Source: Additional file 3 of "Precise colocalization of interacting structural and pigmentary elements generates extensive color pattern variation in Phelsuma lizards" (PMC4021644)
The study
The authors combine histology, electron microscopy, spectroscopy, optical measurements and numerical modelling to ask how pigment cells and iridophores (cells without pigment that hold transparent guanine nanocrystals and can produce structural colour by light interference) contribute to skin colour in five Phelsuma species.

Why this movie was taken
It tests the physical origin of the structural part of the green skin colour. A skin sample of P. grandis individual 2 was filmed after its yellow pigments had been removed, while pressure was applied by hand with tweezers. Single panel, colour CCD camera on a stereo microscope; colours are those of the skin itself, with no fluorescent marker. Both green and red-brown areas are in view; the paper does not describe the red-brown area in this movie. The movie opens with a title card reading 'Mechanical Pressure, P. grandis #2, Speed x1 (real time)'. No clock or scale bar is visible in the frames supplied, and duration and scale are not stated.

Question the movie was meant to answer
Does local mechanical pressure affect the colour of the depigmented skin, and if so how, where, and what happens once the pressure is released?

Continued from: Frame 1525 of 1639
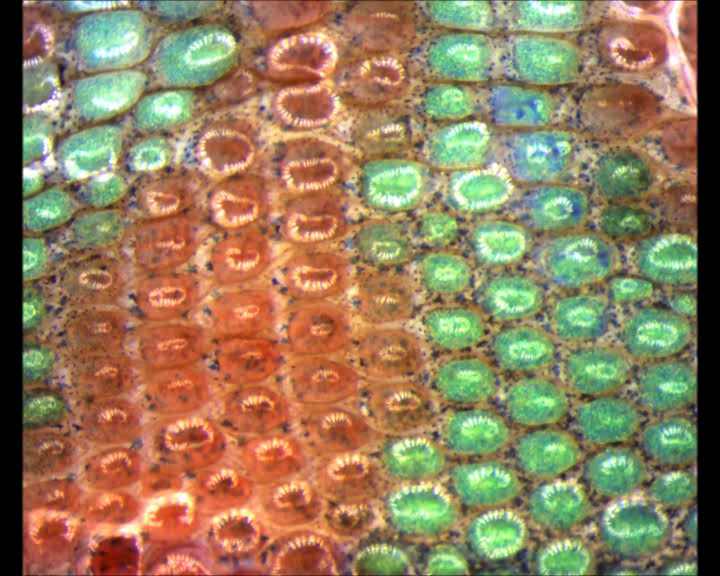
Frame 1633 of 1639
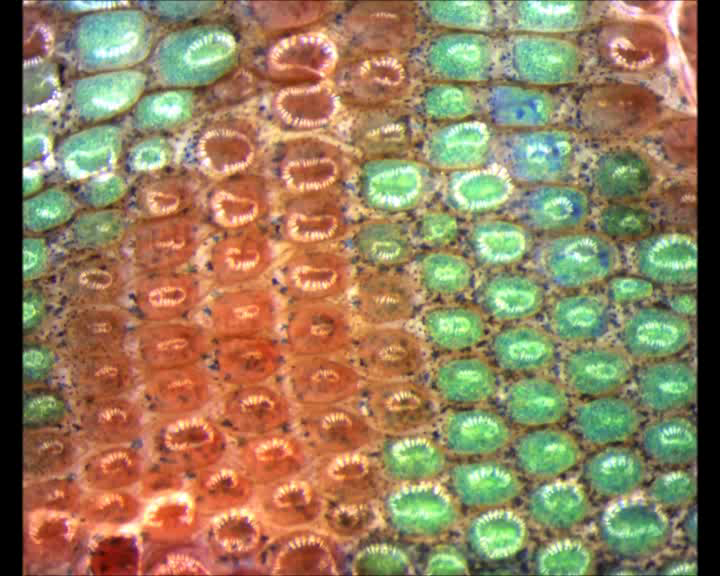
The guanine stacks in the pressed row show almost no further recovery, except in the scale that lagged. There a small blue patch beside the glint fades toward teal, so re-expansion has not quite ended. The uppermost scale stays part blue with teal at one end, the third keeps its blue margin, the largest core scale keeps its few islands, and the one just below it keeps a thin bluish edge.

This interval is about half as long as the previous ones, so for those steady patches it extends the near-plateau without separating a small permanent set from very slow recoil.

As the movie closes, local pressure has shifted structural reflection from green toward blue and violet, and most of that shift has reversed slowly after release. With the yellow pigment removed, this fits squeezed crystal spacing that re-expands passively, though the frames show hue and not the crystals themselves. Unpressed green scales hold their hue; the red-brown scales remain untested.

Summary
Green Phelsuma scales reflect light from iridophores, where stacked guanine crystals and cytoplasm layers select wavelengths by interference. With yellow pigment removed, the scales were still green before pressing (frame 1). Tweezers lay on the skin by frame 113. Metal hid the tissue beneath, but the exposed margin of the scale beside the tips turned blue-green by frame 165 and gained a blue edge before the tweezers lifted. By frame 233 they had lifted, leaving a row of deep blue to indigo scales where the shafts had lain, some split between blue and green. Pressure probably narrowed the gaps between crystals.

Lightly affected margins recovered first (frames 233–337). The core brightened from indigo to blue by frame 481 and turned partly teal and green by 709. Lower scales were largely green by 913, while upper ones lagged. Change then slowed almost to a plateau (1525–1633), with blue patches remaining and one upper scale still slowly losing blue. This fits passive, viscoelastic re-expansion of the stacks. Elapsed time cannot be given, because the movie is labelled real time but shows no clock and its frame rate is not stated.

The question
Yes: local pressure shifts the depigmented green skin toward blue and indigo, only where it was loaded. The movie answers this clearly for colour and place. Frame 233 shows the blue row among green neighbours, and frames 265–269 show the blue travelling with the scales. Release is answered partly: hue returns gradually through frames 337, 481, 709 and 913, but some upper scales are still partly blue at 1633, so complete reversal is not shown. The shift under load was mostly hidden; only a scale margin beside the tips showed it, but the row was already deep blue as the metal cleared. Changed crystal spacing is the best explanation. In the companion movie of the same individual, drying shifts scales from green through blue to near-black and rewetting partly restores them, which also fits a spacing change. Crystals were not seen, and tilt could contribute. Red-brown scales were not visibly pressed, so they remain untested.

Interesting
First, recovery far outlasts the load and eventually slows, though not in step: one upper scale loses blue fastest only after frame 913. Fluid may return slowly between crystals, or the surrounding collagen may creep. The lag is certain, its cause is not, and chemical treatment may exaggerate it. Calibrated indentation of fresh and depigmented skin, with time-resolved spectra, would test this.

Second, blue islands within the largest core scale shrink in place from frame 709 onward instead of drifting. Groups of iridophores may recover independently, with the last patches permanently disordered. Greenish centres in some pressed scales (frames 341–497) resemble the midline stripe that stays green longest during drying in the companion movie, so position within the scale may matter as well as local load. I am confident of the patterns and unsure of permanence. Electron microscopy of the same islands and midlines, measuring crystal spacing and tilt, could decide.

Third, scales at the border between the red-brown and green areas look intermediate, dull brown-green (frames 341 and 913). They may mix red pigment with green-reflecting iridophores, implying graded rather than all-or-none scale identity. The intermediate look is clear, the cell mixture is a guess. Spectra and sections across the border would test it.

